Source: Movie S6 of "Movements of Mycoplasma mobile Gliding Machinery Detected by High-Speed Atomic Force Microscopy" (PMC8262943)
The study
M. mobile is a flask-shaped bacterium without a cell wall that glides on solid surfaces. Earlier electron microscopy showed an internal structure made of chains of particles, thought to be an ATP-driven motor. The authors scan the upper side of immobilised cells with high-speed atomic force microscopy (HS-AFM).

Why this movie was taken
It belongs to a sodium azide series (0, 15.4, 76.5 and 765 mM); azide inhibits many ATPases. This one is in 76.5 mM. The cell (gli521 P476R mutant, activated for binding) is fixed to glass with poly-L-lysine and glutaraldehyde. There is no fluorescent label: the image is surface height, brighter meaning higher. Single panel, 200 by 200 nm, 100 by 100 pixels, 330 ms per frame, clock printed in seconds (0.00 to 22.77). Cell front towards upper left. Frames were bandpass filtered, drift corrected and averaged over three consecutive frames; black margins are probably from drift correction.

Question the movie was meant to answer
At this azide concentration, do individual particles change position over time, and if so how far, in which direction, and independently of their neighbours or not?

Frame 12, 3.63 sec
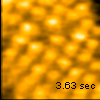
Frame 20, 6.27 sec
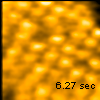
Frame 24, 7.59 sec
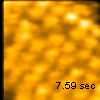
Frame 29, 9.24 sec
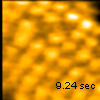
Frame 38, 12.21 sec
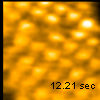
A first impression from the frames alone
One particle switches repeatedly between two peak positions through a two-lobed stage, and its outer position appears to be the regular lattice site. The partner's peak alternates between an inner and an outer position, often within one or two frames, with both lobes visible around frames 15-22 and 26-30. Extrapolating its row forward by one spacing from the particle that later sinks lands near the outer position, so the inner one seems to be the off-lattice state. One lobe fades as the other grows, which fits a unit with two parts that can press on the membrane alternately. F1-type heads are roughly 10 nm wide, similar to the lobe separation, and other work describes the motor particle as a paired F1-like unit, so the lobes could be two halves of one particle. That assignment is a guess.

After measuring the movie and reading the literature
One motor particle wanders sideways, no proven switch
One particle of a bacterium's gliding motor shifts sideways by up to about 12 nm in two early excursions, but the movie cannot show a true switch between two fixed positions, partly because each frame is a blend of five scans.

Mycoplasma mobile glides with chains of motor particles under its membrane; the AFM tip feels them as bumps about 32 nm apart. The first reader saw one bump, beside a tall front particle, switch repeatedly between two places, and suggested that two halves of one particle press on the membrane in turn. Unaveraged frames, which would settle this, are not available.

The bump does move. Its spread, 4.9 nm, is shared by only 2 of 18 tracked particles, and 0 of 60 simulated static bumps reached it. The motion is mostly across the chain. Its usual outer position is about 3 nm from the extrapolated site, the inner positions 6-12 nm to the right facing front. So 'outer is the lattice site' holds loosely.

The switch is not established. There are two inner visits, frames 2-6 and 22-27, at different places, and a third position. Across the chain, one Gaussian fits as well as two. In 2D, two clusters do beat one and four beat two, but simulated wandering also produces that gain. Two peaks are separate in 4 of 70 frames, with no common axis; that is more than most simulations gave and remains unexplained for two of them. A sharp switch is disfavoured; a switch with a few nanometres of jitter cannot be told from wandering.

One measurement changes how the movie should be read. Spectral nulls at one fifth and two fifths of the frame rate show that each frame blends five scans, 1.65 s. The three azide movies all show this; the no-azide movie shows three. Averaging the raw S3 panel by five reproduces S5 better than by three. The Methods say three. A change 'within one or two frames' therefore cannot be timed, and any jump passes through blended frames.

The twin-half idea is unlikely: the F1-like heads are 10-12 nm apart along the chain, while this bump moves mostly across it.

The source paper reports sideways moves of 8-9 nm with returns, and Fig. 3C plots this particle, including its detached early position. But the event is not a clean example of that stroke. The stroke goes left and down, as my S5 tracks reproduce; here the excursion is to the right with little height change. Overlap with the tall neighbour may contribute, since the two positions correlate 0.36.

Best account: sideways displacement of one bump, cause untested, blurred by averaging and overlap.

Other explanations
1) Two fixed sites plus jitter: about 20%. A sharp, jitter-free switch is disfavoured (simulated delta-BIC medians 22-89, positive in 97% or more of runs, real -4 to -5.6). With 2.5-4 nm slow jitter the two-site model cannot be told from single-site wander: 22-33% of two-site runs score as low as the real track, and 28-33% of single-site runs do (18 runs per case).
2) Two halves of the twin ATPase pressing in turn: about 5%. For: spacing; the paper's averaged particle (19 particles) has two peaks 10.0 nm apart, and two-maximum frames are more than simulated. Against: the twin lies along the chain (PMC8406192; Fig. 2H-I), whereas the displacement and 3 of 4 lobe pairs lie mainly across it.
3) Overlap with the tall neighbour: about 15%, mainly frames 2-6, where the peak is a shoulder of it. Against: static simulation with the measured neighbour height gives only 0.8 nm, correlation with neighbour height 0.27 (0.13 without frames 1-7), and frames 22-27 occur with the neighbour dim. The neighbour's own movement was not put into the simulation, and the two positions correlate 0.36, which favours this rival somewhat.
4) Drift or slow-scan artefact: low; common drift removed, other axes not near vertical as a group. Tip force and scan direction cannot be tested here.

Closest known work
Nearest: PMC8262943 (source, opened). Same: particles moving 8-9 nm across the chain and returning, two-peaked particle, this particle's trace in Fig. 3C. Differs: the quantified events are at 0 and 15.4 mM, left and downward.
PMC8406192 (opened, passages only): isolated particle is a dimer of F1-like hexamers 10.4-12.5 nm apart, aligned along the chain every 31 nm; HS-AFM peaks of isolated dimers vanish by subunit loss, not by alternating. Same spacing, different axis.
PMC11864180 (opened, passages only): cryo-EM of the dimer ('twin motor'); no alternating lobes in the passages read.
PMC6935860, PMC11852755: seen in search only.
Left as new: only an unexplained rightward excursion of one particle, and the five-scan averaging, which is a processing detail.

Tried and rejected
Deconvolving the five-scan average: validated on S5 against the raw S3 panel (0.86, from 0.66 before); on S6 no two-site histogram across the chain (delta-BIC -1), though in 2D two clusters still beat one by 9, and single scans are noisy.
Static particle plus noise as sole cause: rejected.
Jitter-free switch: disfavoured. That simulation looked decisive; with realistic jitter its power was lost.
Matching this event to the paper's left-and-down stroke: tested, came out against.
Splitting the partner's track at its main axis by a two-component fit gives 11 visits, more than the 2 by hysteresis; the extra ones are crossings of overlapping components.
A check returned nothing and was rerun smaller. Dwell times were not extracted: the 1.65 s window is about as long as the visits.

